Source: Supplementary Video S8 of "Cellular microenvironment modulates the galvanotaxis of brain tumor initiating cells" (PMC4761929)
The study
The authors use a microfabricated chip to apply a direct-current electric field to patient-derived glioblastoma brain tumor initiating cells (BTICs), on a coated 2D surface or inside a 3D gel, follow their migration by time-lapse, and test inhibitors of candidate signalling and cytoskeletal molecules.

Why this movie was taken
It is the 3D experiment with the PI3K inhibitor LY294002 (50 µM, added at least 3 h beforehand). The cells are BTICs, probably line GBM612 (the line chosen for mechanistic work; the video title does not name it), embedded in collagen I and hyaluronic acid (1 mg/mL each) and left at least 36 h to spread. The gel is about 250 µm thick, so cells lie at different depths. Single panel, greyscale transmitted light (looks like phase contrast), no fluorescent marker. The arrow marks the 1 V/cm field: cathode (-) left, anode (+) right. The clock runs 00:00 to 09:00; it is printed "MM:HH" but most likely means hours:minutes, so 9 h, about 5 min per distinct frame. Scale bar 100 µm.

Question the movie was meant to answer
How do cells in a 3D gel move and change shape in an electric field when PI3K is inhibited, and do they show any directional preference?

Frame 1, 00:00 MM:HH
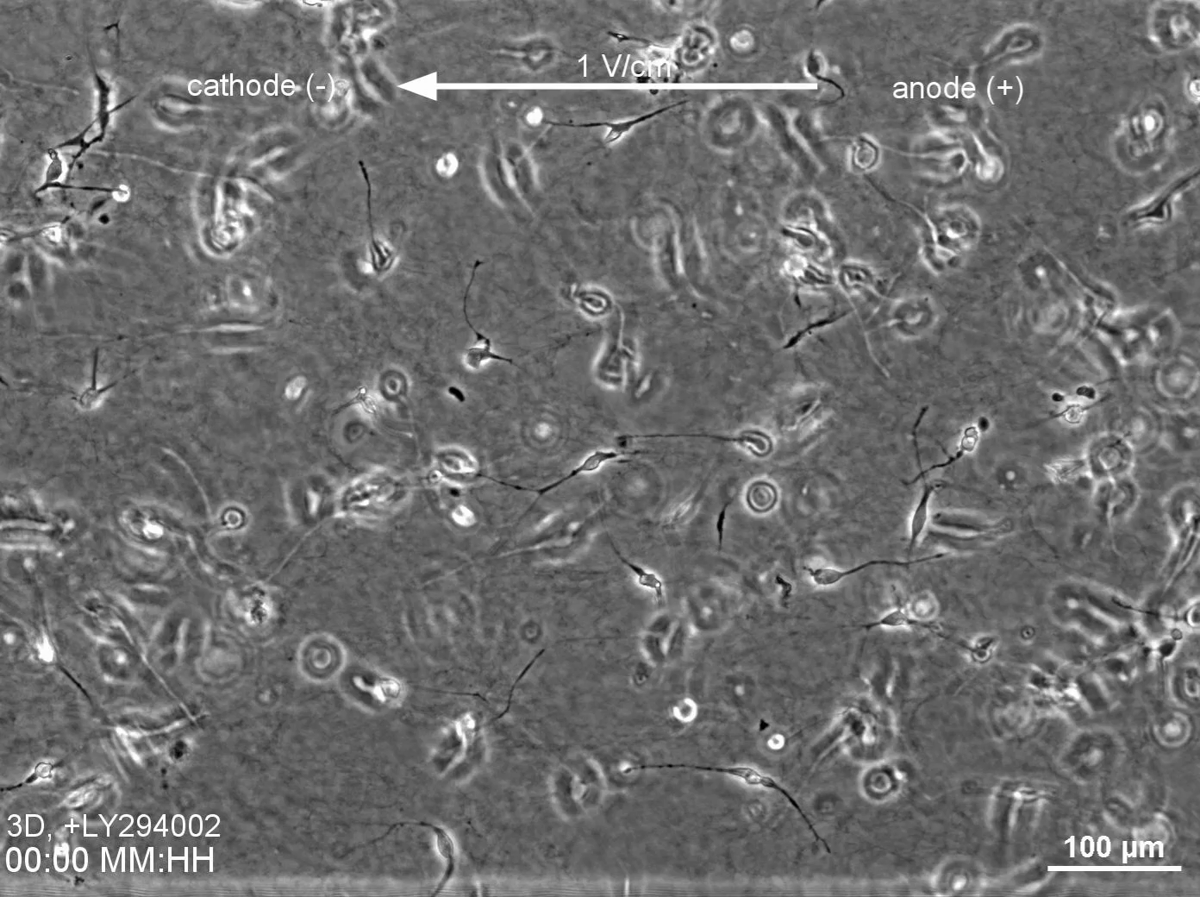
These are glioblastoma tumor-initiating cells embedded in collagen I and hyaluronic acid, a soft fibrous mesh they must pull on and squeeze through. In such gels, glioma cells typically extend a thin leading process, grip the matrix through integrins and CD44, and draw the soma and its stiff nucleus forward by actomyosin contraction. A direct-current field can bias which process wins, probably by redistributing charged membrane receptors or altering ion fluxes. PI3K is a candidate relay: in other migrating cells it makes PIP3 on one side, recruiting Akt and Rac activators that build protrusions there. LY294002 tests whether steering, motility or both need that relay, although at 50 µM it also hits mTOR and CK2.

After at least 3 h in the drug, many cells remain polarized: small spindle-shaped somata carry one or two slender, sometimes branched processes, a few spanning over 100 µm overall. These arms probably grew during spreading before drug addition, so they show that PI3K inhibition has not abolished existing shape, not that protrusion is still active. Processes point both along and across the field, with no obvious shared polarity. Compact, rounded cells may be unspread, dividing or dying; ringed, blurred ones lie at other depths, so their shape is uncertain. Motility cannot be judged yet.

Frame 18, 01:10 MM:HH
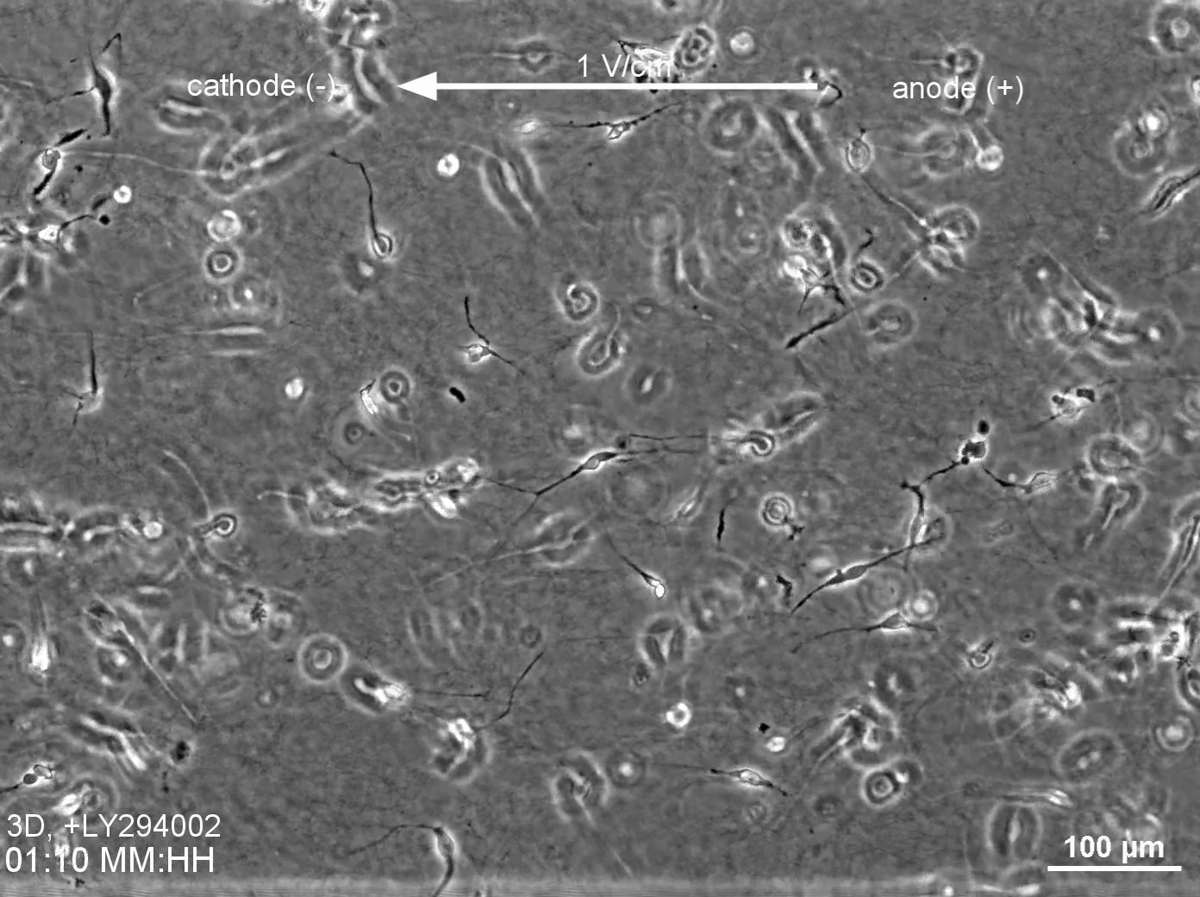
The cells are still remodelling their arms and shifting their bodies, so LY294002 has not stopped protrusion, retraction or soma movement, which the first frame could not show. In the anodal half, one cell sends a slender process toward the cathode by about 00:25, and its soma then follows by roughly 20 µm. Its neighbour also grows a new cathode-side process within 25 min, but its soma ends up about 20 µm toward the anode, sliding along its older arm. Protrusion and soma displacement are therefore not reliably coupled, and no shared direction has emerged.

Retraction is equally active: the branched cell between them withdraws a roughly 50 µm arm by 00:30, and a bipolar cell near the lower edge shortens both arms while its soma barely moves. Probably actin assembly continues through PI3K-independent Rac or Cdc42 input, or residual PI3K activity, while RhoA–myosin tension pulls back poorly anchored arms. Many other somata stay nearly in place.

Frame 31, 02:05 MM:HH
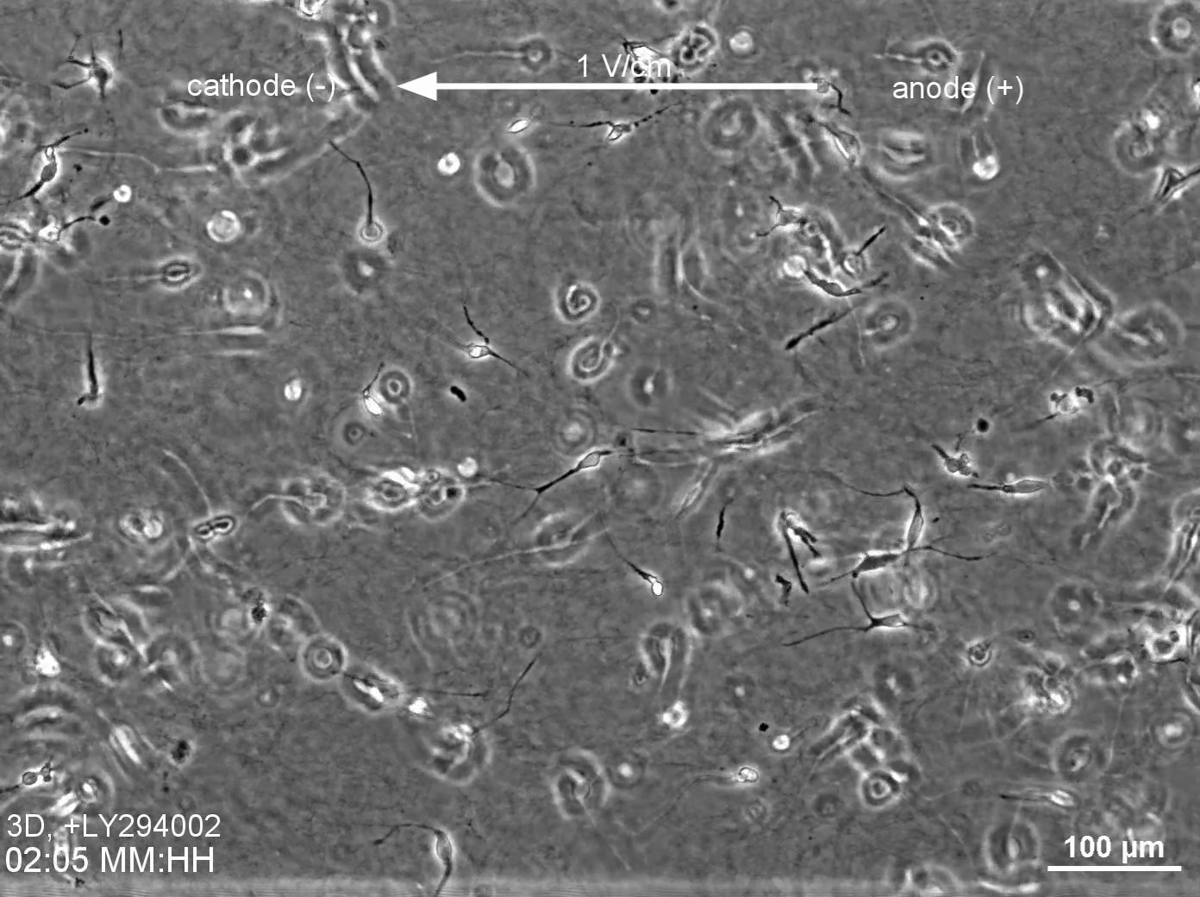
The drugged cells are actively breaking and rebuilding polarity, so their protrusions are not just relics of pretreatment spreading. In the anodal half, a rounded cell enlarges the small branched process it began at about 01:05 and has two thick arms by 02:05, mostly across the field. At least some compact cells are therefore viable and able to spread. Nearby, an upright cell grows an arm of roughly 50 µm toward the cathode. The bipolar cell near the lower edge pulls in both dark arms and its soma rounds, although a fainter, deeper-looking arm persists on its cathode side.

Somata also advance, but in opposite directions. A cell at the cathodal end elongates and travels about 35 µm toward the cathode. In the upper anodal cluster, one cell sends out forked cathodal arms from about 01:45 and shifts slightly after them, whereas a star-shaped neighbour draws its body into its anode-side arm. In the lower anodal cluster, a long bipolar cell shifts a further 20 µm anodally. Probably PI3K-independent actin assembly starts arms, and adhesion and myosin tension decide which arm the nucleus follows. These opposing moves argue against uniform steering, but population bias remains unmeasured.

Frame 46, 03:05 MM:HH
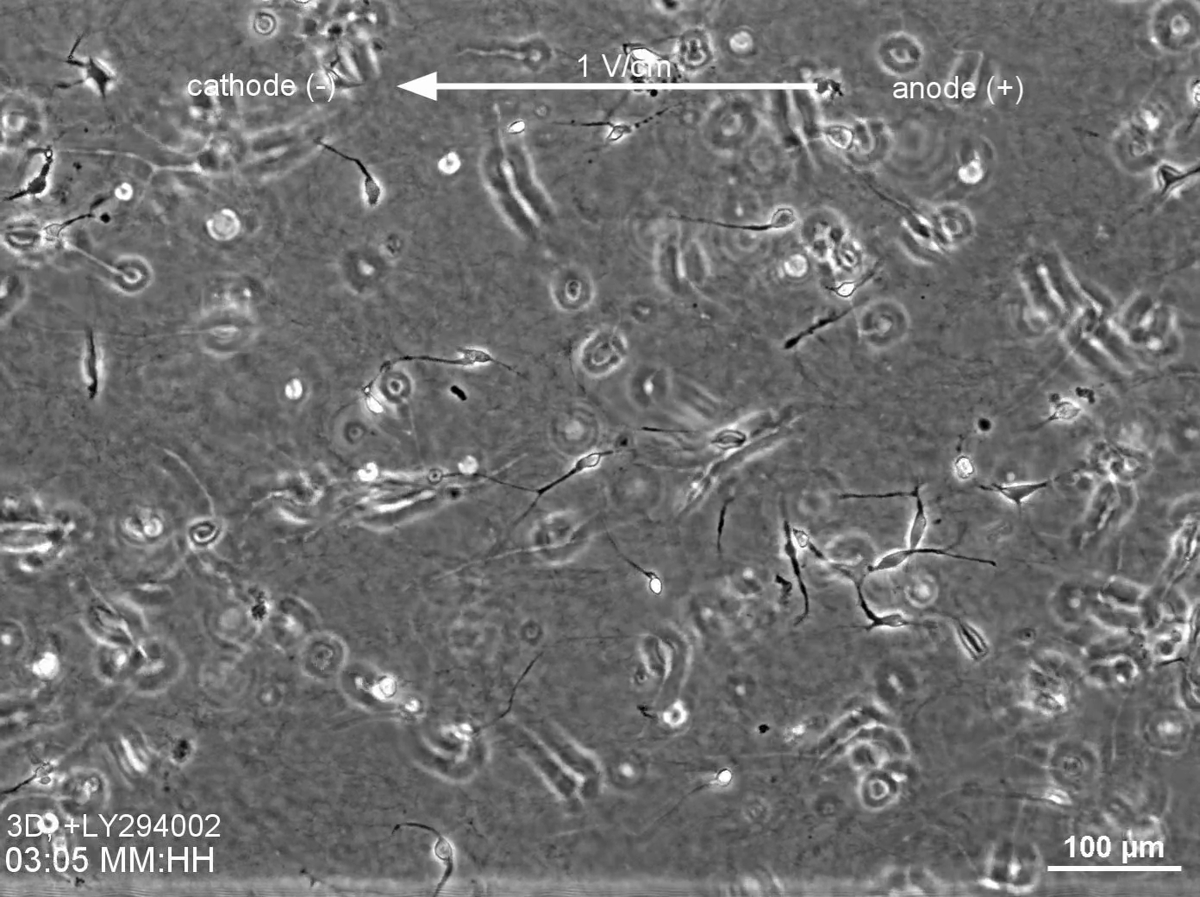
Several drugged cells now extend arms or advance toward the cathode, so directed-looking movement is still possible with LY294002 present. At the cathodal end, a single-armed cell loses its level process, keeps or regrows an oblique one, and its soma travels about 30 µm cathodally. Farther in, the three-armed cell withdraws its upward arm and, from about 02:35, builds a cathode-side arm of roughly 70 µm while its soma stays nearly still. At the edge of the upper anodal cluster, another cell drops one branch of its fork and stretches the other into a similarly long cathodal process, also with a stationary soma. In both, the front is built before the body moves.

The bias is not uniform. Near the cathode label, a soma slides about 30 µm up its established arm, mostly across the field, shortening the arm as it goes; myosin contraction behind the nucleus probably drives this. The lower cell of the star-shaped group retracts its long cathodal arm, and its neighbour keeps an anode-side one. Residual PI3K, a PI3K-independent field response, or chance and local fibre alignment could explain the cathodal examples; only tracked populations with a no-field control would separate these.

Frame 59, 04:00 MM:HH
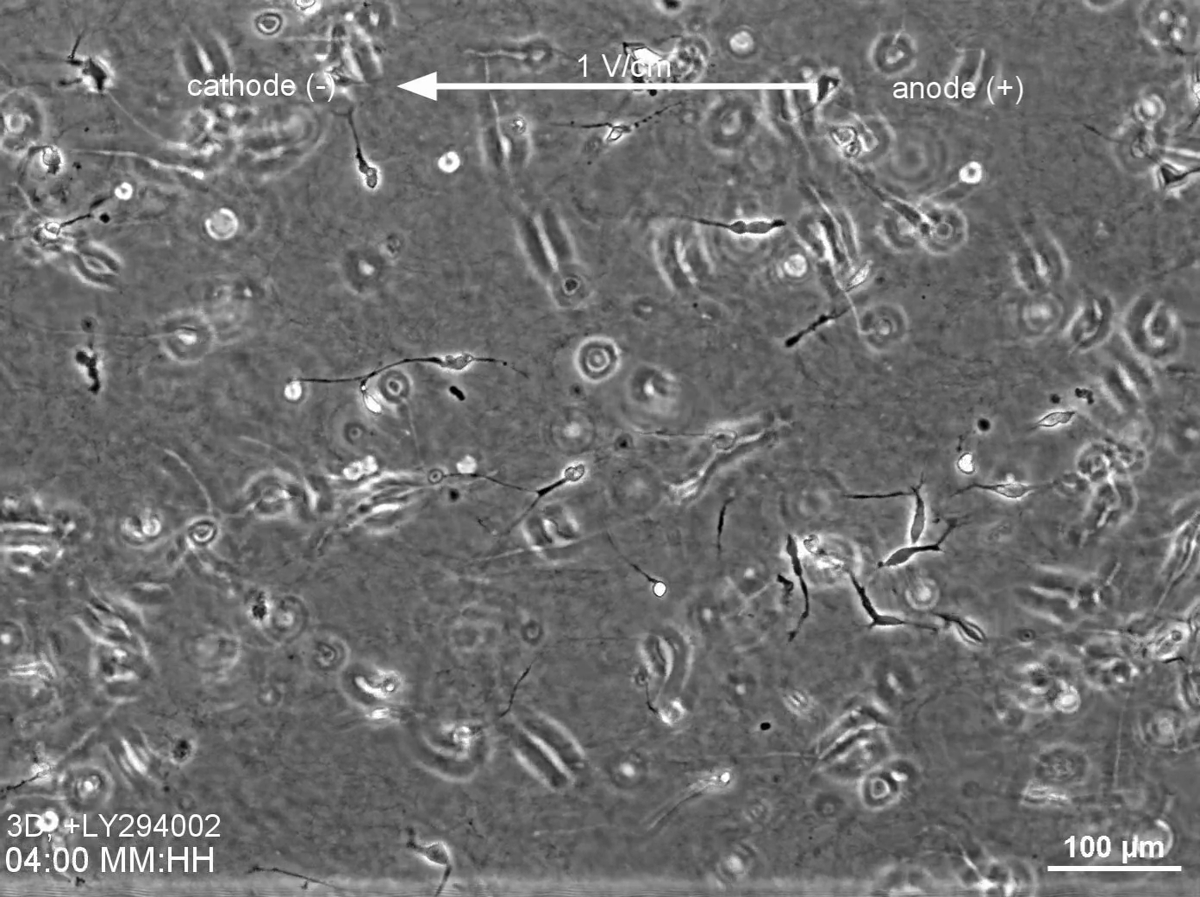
Long cathodal arms are now being followed by soma movement, so at least some drugged cells can turn a protrusion into travel. The formerly three-armed cell pushes its cathodal tip forward by about 50 µm by 03:35 and 65 µm by 03:45, giving an arm of roughly 115 µm, while its soma advances only about 15 µm. The cell at the edge of the upper anodal cluster elongates its rounded soma and moves about 20 µm along its cathodal arm, leaving a short process behind. The central bipolar cell loses its anode-side arm, rounds, and shifts slightly cathodally. Probably the leading arm grips the gel first, and myosin tension then frees the rear and pulls the nucleus forward.

Polarity remains unstable elsewhere. The star-shaped cell replaces its long anodal arm with an oblique, branched one on the same side, with little net soma movement, and the cell below the cathode label swaps its oblique arm for one across the field. An upright cell near the cathodal edge collapses into dark, rounded lumps, which may mean detachment or death. The cathodal examples are accumulating, but they do not yet establish a population bias or a PI3K-independent field response.

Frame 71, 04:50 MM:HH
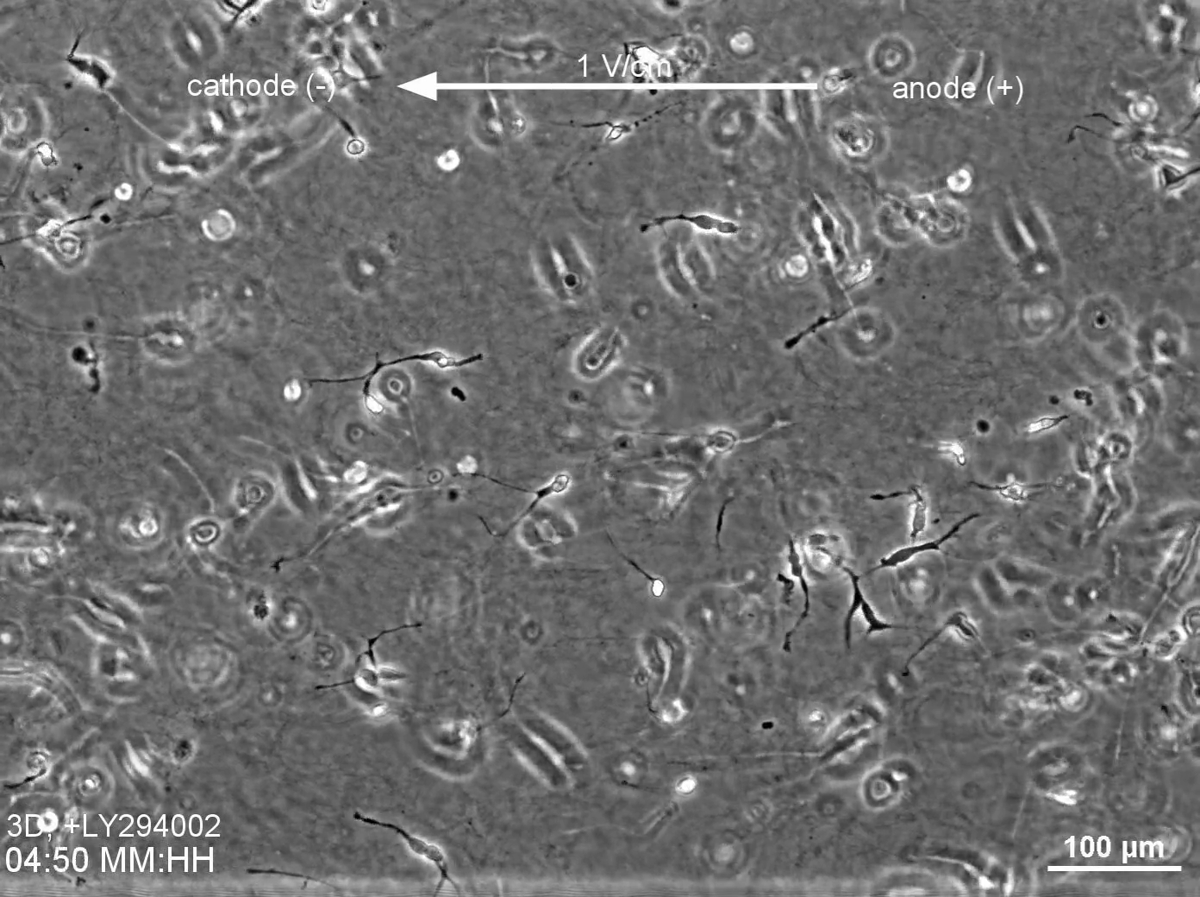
Cathodal soma advance continues in a few drugged cells, so the long arms are still producing travel. The spindle cell in the upper anodal half now moves as a unit: its forked leading tip, its soma and its rear all shift about 30-35 µm cathodally, so front growth and rear withdrawal are balanced. The rounded cell near the lower edge also travels about 30 µm cathodally and has a new cathode-side arm. The formerly three-armed cell pulls in its thin anodal process and its soma advances only about 10 µm. Actin growth at the front with myosin-driven rear contraction would probably explain these.

Other cells build arms without a shared direction. Close to the gel's lower border, one extends a roughly 60 µm oblique cathode-side process while its soma stays put, and a compact body above it, possibly two overlapping cells, sprouts arms toward both poles. In the anodal cluster, one cell shortens its cathodal arm while its neighbour lengthens an anode-side one.

Below the cathode label, a cell slides about 25 µm across the field and rounds; another rounds at the arrow's tail, through lost adhesion or mitotic entry, though no division is visible. PI3K inhibition still leaves mixed polarity, not uniform steering.

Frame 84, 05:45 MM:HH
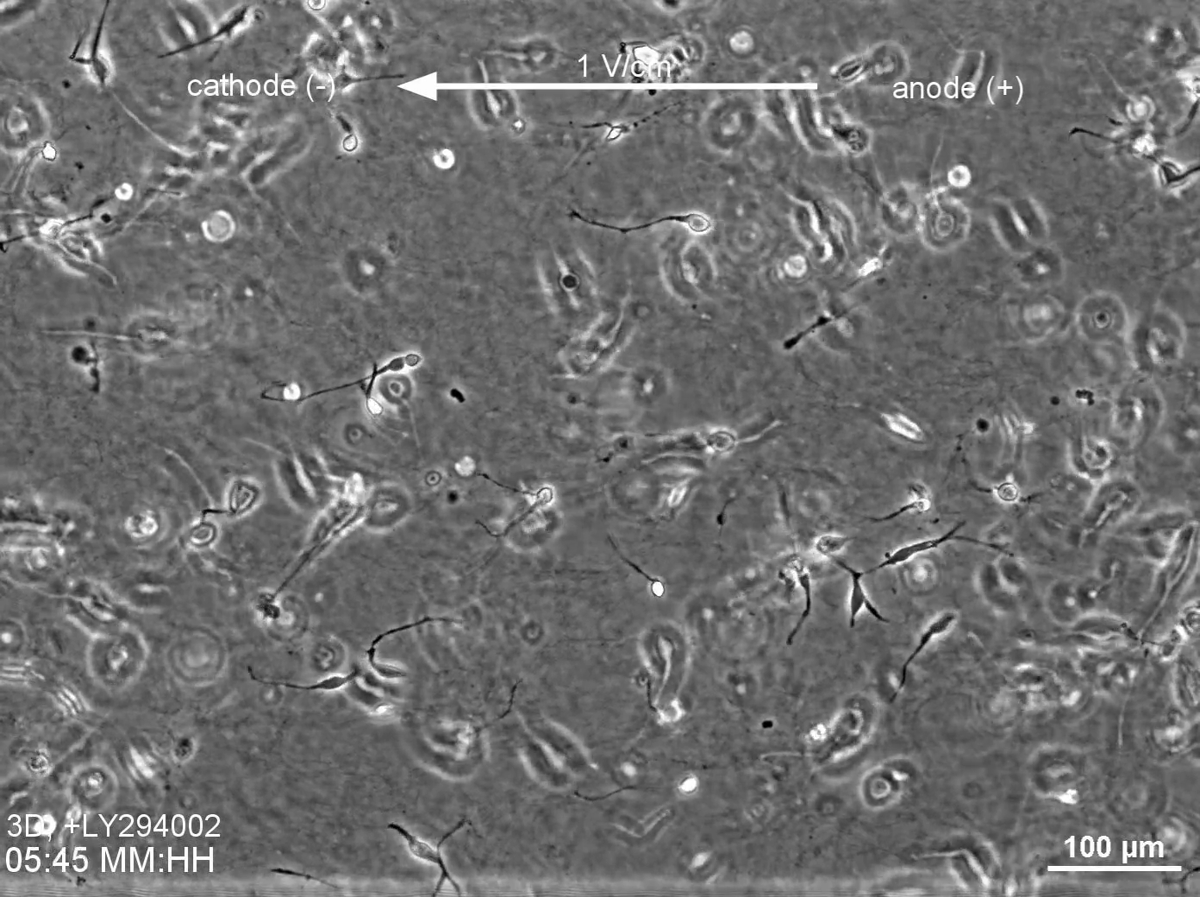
The drugged cells continue alternating front extension with soma advance. The upper spindle cell, which had moved front and rear together, now sends its cathodal arm about 50 µm ahead while its rounding soma advances only about 10 µm. The formerly three-armed cell finally carries its soma about 25-30 µm cathodally, mostly after 05:15, withdrawing its anodal tail as its front lengthens. A small bright cell in the anodal half also travels roughly 40 µm cathodally, and the lower cell of the star-shaped group shifts its body about 35 µm along its upper arm, obliquely toward the cathode. Probably actin-driven extension and myosin-driven pulling alternate without needing full PI3K activity.

The compact body below centre now resolves into two cells: one slides about 25 µm cathodally behind its own arm, while the other stays and lengthens an arm toward the anode. Near the lower border, a cell shortens its cathodal arm as an anodal branch rises at its rear foot, perhaps from an underlying second cell. The spindle that was formerly star-shaped adds a long anodal branch. Cathodal travel is prominent in the cells followed here, but protrusion direction remains mixed, and without a no-field comparison steering is unproven.

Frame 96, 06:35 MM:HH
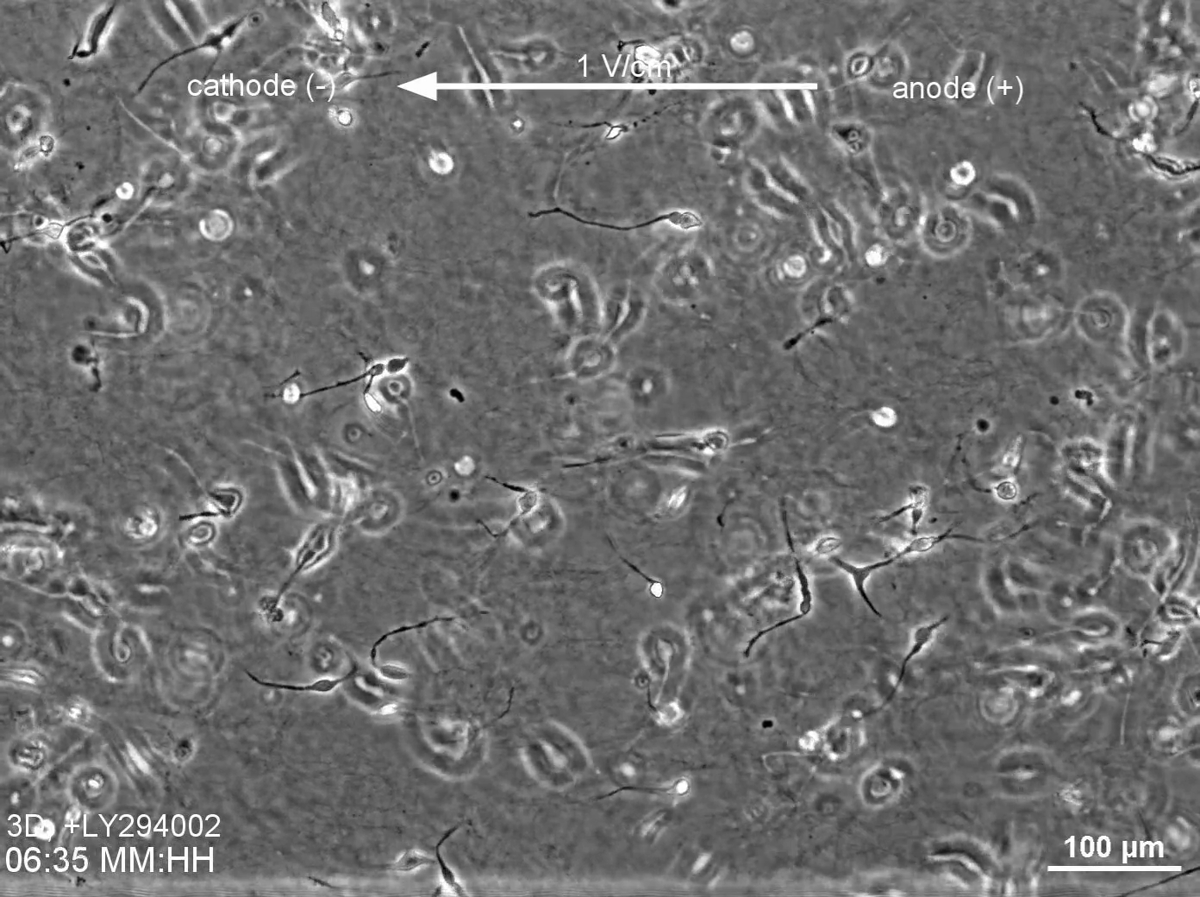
Several drugged cells are pushing cathode-side arms ahead of their bodies, so protrusion remains effective after six hours. The upper spindle cell extends its leading arm another 30 µm and forks its tip, while its soma follows by only about 10 µm. The long bipolar cell below extends its cathodal process similarly with a nearly stationary body. Paired tips probably reflect competing actin-rich exploration sites that have yet to generate enough traction to draw the nucleus forward.

In the anodal cluster, one cell stretches out an oblique cathodal arm as its soma slides about 20-30 µm mainly across the field. Its star-shaped neighbour loses one of two lower arms, and the adjoining spindle compacts its soma while keeping a long anodal process. Near the lower border, a soma draws away from the branch at its foot, and a second cell with its own body is left holding the anodal arm; no mitotic rounding came first, so overlap explains this better than division. An elongated bright cell above the anodal cluster gradually rounds up; detachment, mitotic entry or early death could explain this, and no division is visible. Cathodal extension is again common among the cells followed, but polarity is still not uniform.

